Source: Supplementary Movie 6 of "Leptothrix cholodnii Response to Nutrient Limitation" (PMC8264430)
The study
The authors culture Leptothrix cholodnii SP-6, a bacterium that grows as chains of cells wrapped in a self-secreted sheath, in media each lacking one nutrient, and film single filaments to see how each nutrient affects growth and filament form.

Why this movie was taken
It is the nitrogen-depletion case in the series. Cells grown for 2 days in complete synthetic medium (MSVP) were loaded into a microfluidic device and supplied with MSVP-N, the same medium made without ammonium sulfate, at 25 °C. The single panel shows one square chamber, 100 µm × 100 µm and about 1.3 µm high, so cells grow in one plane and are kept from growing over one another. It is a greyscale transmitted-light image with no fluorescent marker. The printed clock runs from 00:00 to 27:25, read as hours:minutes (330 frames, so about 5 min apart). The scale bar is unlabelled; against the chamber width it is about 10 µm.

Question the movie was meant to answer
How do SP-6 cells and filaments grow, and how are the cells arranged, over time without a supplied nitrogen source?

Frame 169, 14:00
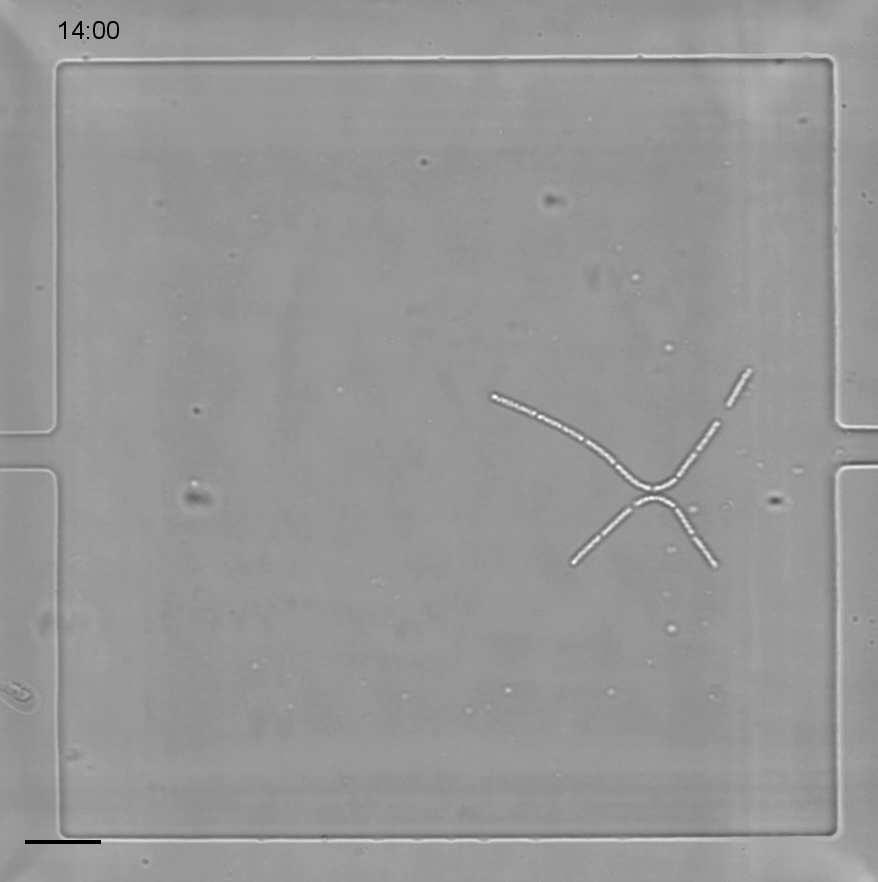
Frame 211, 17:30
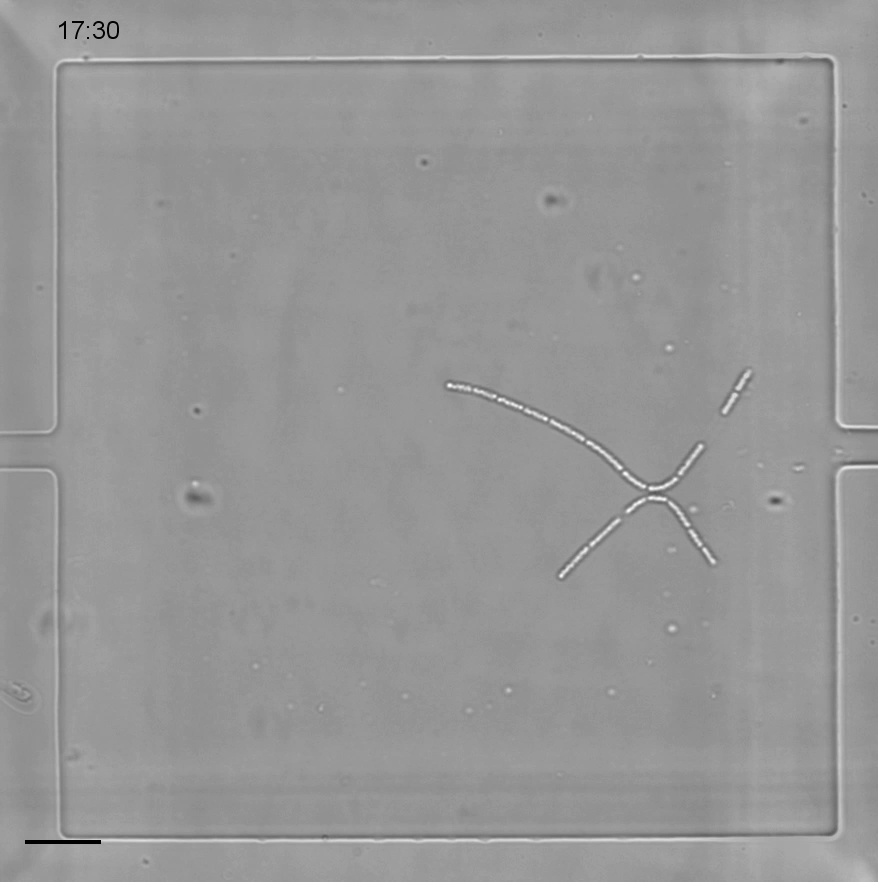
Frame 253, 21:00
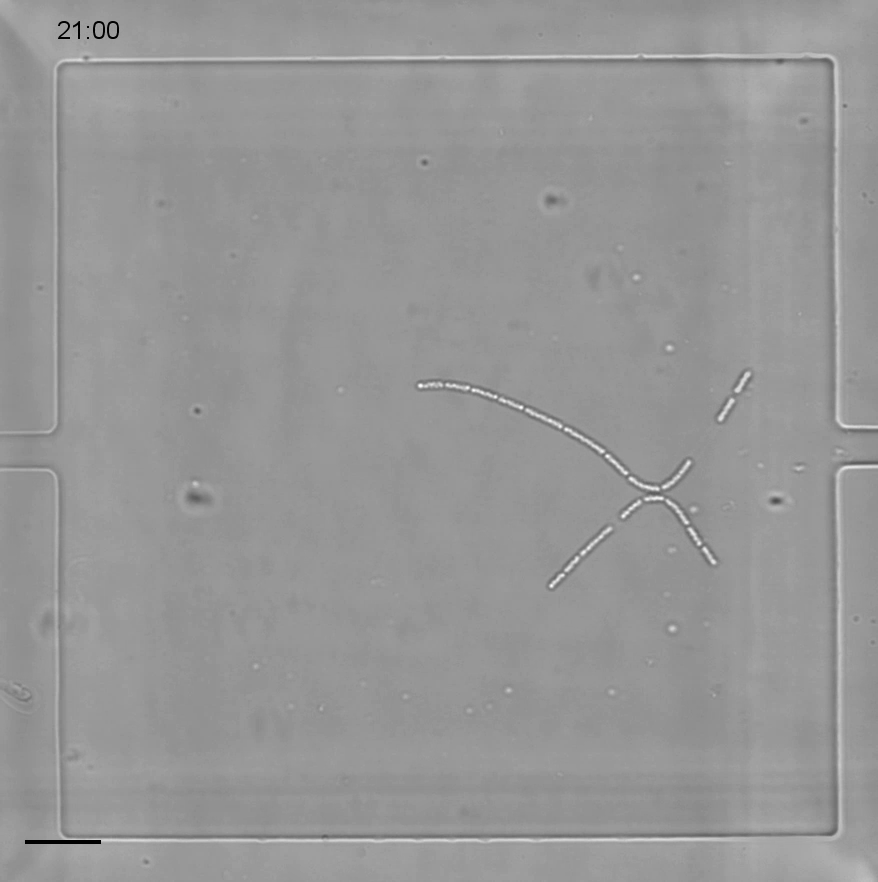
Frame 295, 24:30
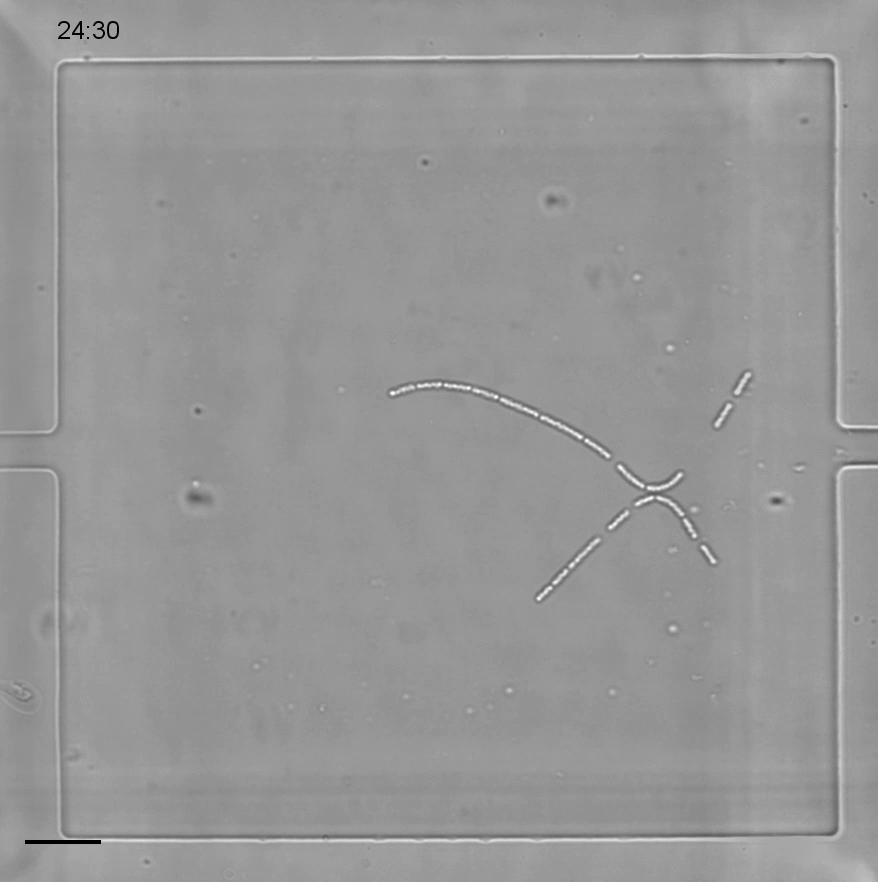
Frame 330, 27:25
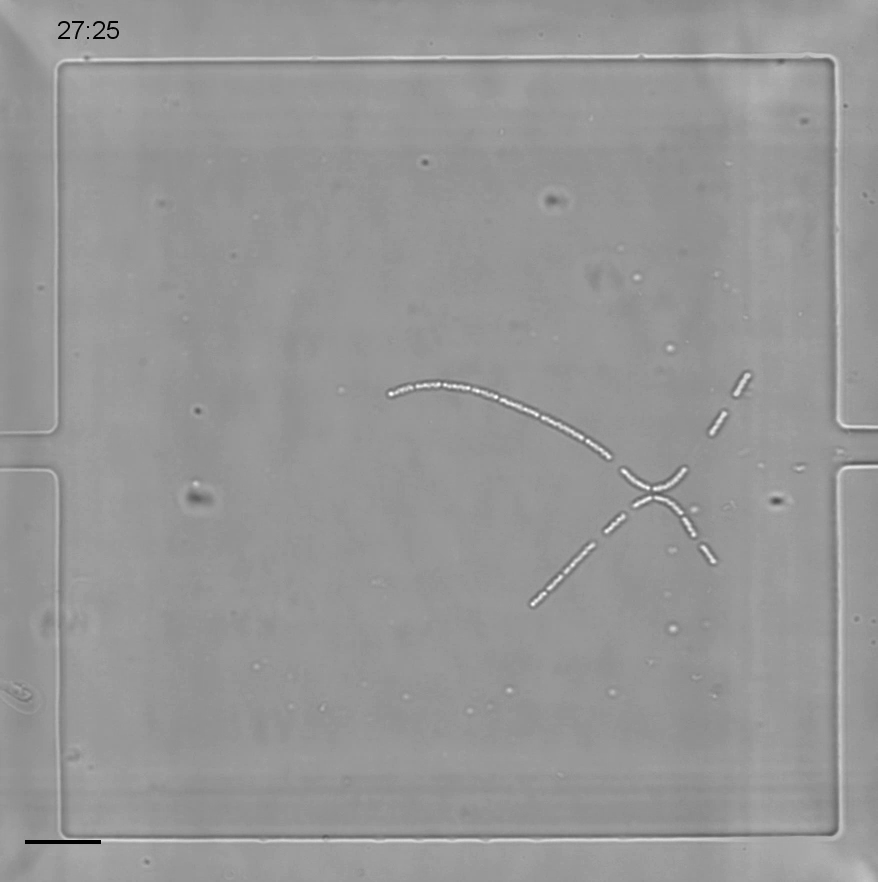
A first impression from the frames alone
A non-elongating end group keeps being carried outward across a gap. Frames (as measured in the notes): the end group stays close to 11 µm but advances nearly 2 µm in 17:30-21:00, about 2.3 µm in 21:00-24:30 and about 1 µm afterwards. Once the gap behind it is open, growth of cells behind cannot push it directly. Inference: continued secretion of sheath fibrils could push or drag the group, so that carbon-rich, nitrogen-poor cells keep exporting polysaccharide after growth fades. Slow surface motility and release of stored tension are alternatives. Net direction is outward, unlike random shuttling.

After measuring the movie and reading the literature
Starved bacterial chain ends slide without growing
In a nitrogen-starved sheathed bacterium, one outermost group of cells slid about 5 micrometres outward over 10 hours while barely growing; the paper already describes such moving ends, and one travelled further without a carbon source.

Leptothrix cholodnii grows as a row of cells inside a sheath it secretes. The first reader noticed that, late in nitrogen starvation, the outer group of cells on one filament keeps moving away although it no longer lengthens and a gap lies behind it.

What is untested comes first. There is no sheath label, mutant, tension release or flow measurement here, so the motor is unknown.

The observation is real, for one of the four filament ends. Drift is 0.12 µm. Between frames 211 and 327 the group's rear moved 4.7 µm and its tip 5.3 µm, while its span grew 0.58 µm. Movement was outward in all nine hourly intervals, though in only 59% of five-minute steps. The longer filament's free chain slid too, by 9.4 µm, but was still growing and later stalled; the two anchored ends did not move outward.

Two details change the reader's picture. The group behind also moves out by 3.8 µm, so the gap widens only from 1.35 to 1.98 µm. And the group was moving about three times faster than it grew by 13-16 h, so this is no special late phase.

What moves it? Over the whole short filament cells added 1.3 µm while the tip advanced 5.2 µm and gaps opened by 3.6 µm. Growth cannot pay for that. In the carbon-free movie one detached end cell goes out about 10 µm in 8.7 h, then turns back about 6 µm, which push from behind cannot do; that is one cell in another medium. Movies without phosphate or vitamins also show separating pieces, but those were growing. One complete-medium filament had no gap above 0.6 µm, but was filmed for only 10.5 h. I infer self-propelled movement along a sheath track, at about 60%. The main contrary result is that the group's steps correlate with its neighbour's (r = 0.57), so transmitted push stays at about 25%.

The reader's surplus-carbon idea is disfavoured, since the carbon-free cell travelled faster, one group against one. Stored carbon could still feed secretion.

The paper covers most of this. It says that under C, N, P and vitamin limitation the tip cell lays an EPS track as it moves forward and others follow, and Figure 2A shows moving end groups. Supplementary Figures S4-S6 show this experiment but could be read only as legends, and the 2020 paper it builds on was not available. What remains is a growth budget from one filament, so I score it low.

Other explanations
1. Push from cells behind passed on through the sheath (about 25% as main cause). For: the neighbour moves out 3.8 µm and its steps correlate at zero delay (r about 0.6). Against: all cells add only 1.3 µm while gaps widen in net by 3.6 µm.
2. Release of stored bending tension (about 7%). For: both filaments bend where they touch; not tested by release. Against: outward in 9 of 9 hourly intervals; the carbon-free cell moves far in a nearly straight filament.
3. Medium flow (about 6%). For: both free tips here move left, and flow was not measured. Against: tip steps of the two filaments are uncorrelated (r 0.01 at lag 1, 0.02 at lag 3, -0.24 at lag 6); in the carbon and vitamin movies the two ends of one filament move apart.
4. Stage drift or focus (under 2%): 0.12 µm against about 5 µm. The long filament's tip does correlate with residual drift (r 0.30-0.45); the short one does not (under 0.1).
5. The group elongates by the same amount: excluded, +0.58 against +4.7 µm.

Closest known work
Nearest, opened: PMC8264430 (source paper), the same phenomenon in words for C, N, P and vitamin limitation and in Figure 2A for carbon; what is left is the measurement that one group's travel exceeds its growth. PMC5037351 (passages read): Leptothrix OUMS1 ensheathed fragments break off and move rapidly; differs in being fast and free. Kunoh et al. 2020, cited for reversal and for gaps in cell chains, was not found in the open collection and was not read, so it could already contain this. PMC11178357 (search result only, a check, not opened): cyanobacterial gliding, an analogy.

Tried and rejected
Drift, focus and threshold choice. Common flow or stage motion, by correlating the two tips. A first edge tracker failed and was replaced by a seeded one. A check returned no pictures; carbon and phosphate kymographs were shown in a check and the vitamin case measured from 7 frames. In the complete-medium control, apparent gaps of 13.8 and 5.6 µm at frames 95 and 105 are the second filament crossing the path near 48 µm, not gaps in the chain. The vitamin gap widened 2.2 to 6.7 µm (frames 853-1282) but the left group lengthened 10.8 to 17.4 µm, so it is no example of non-growing motion.

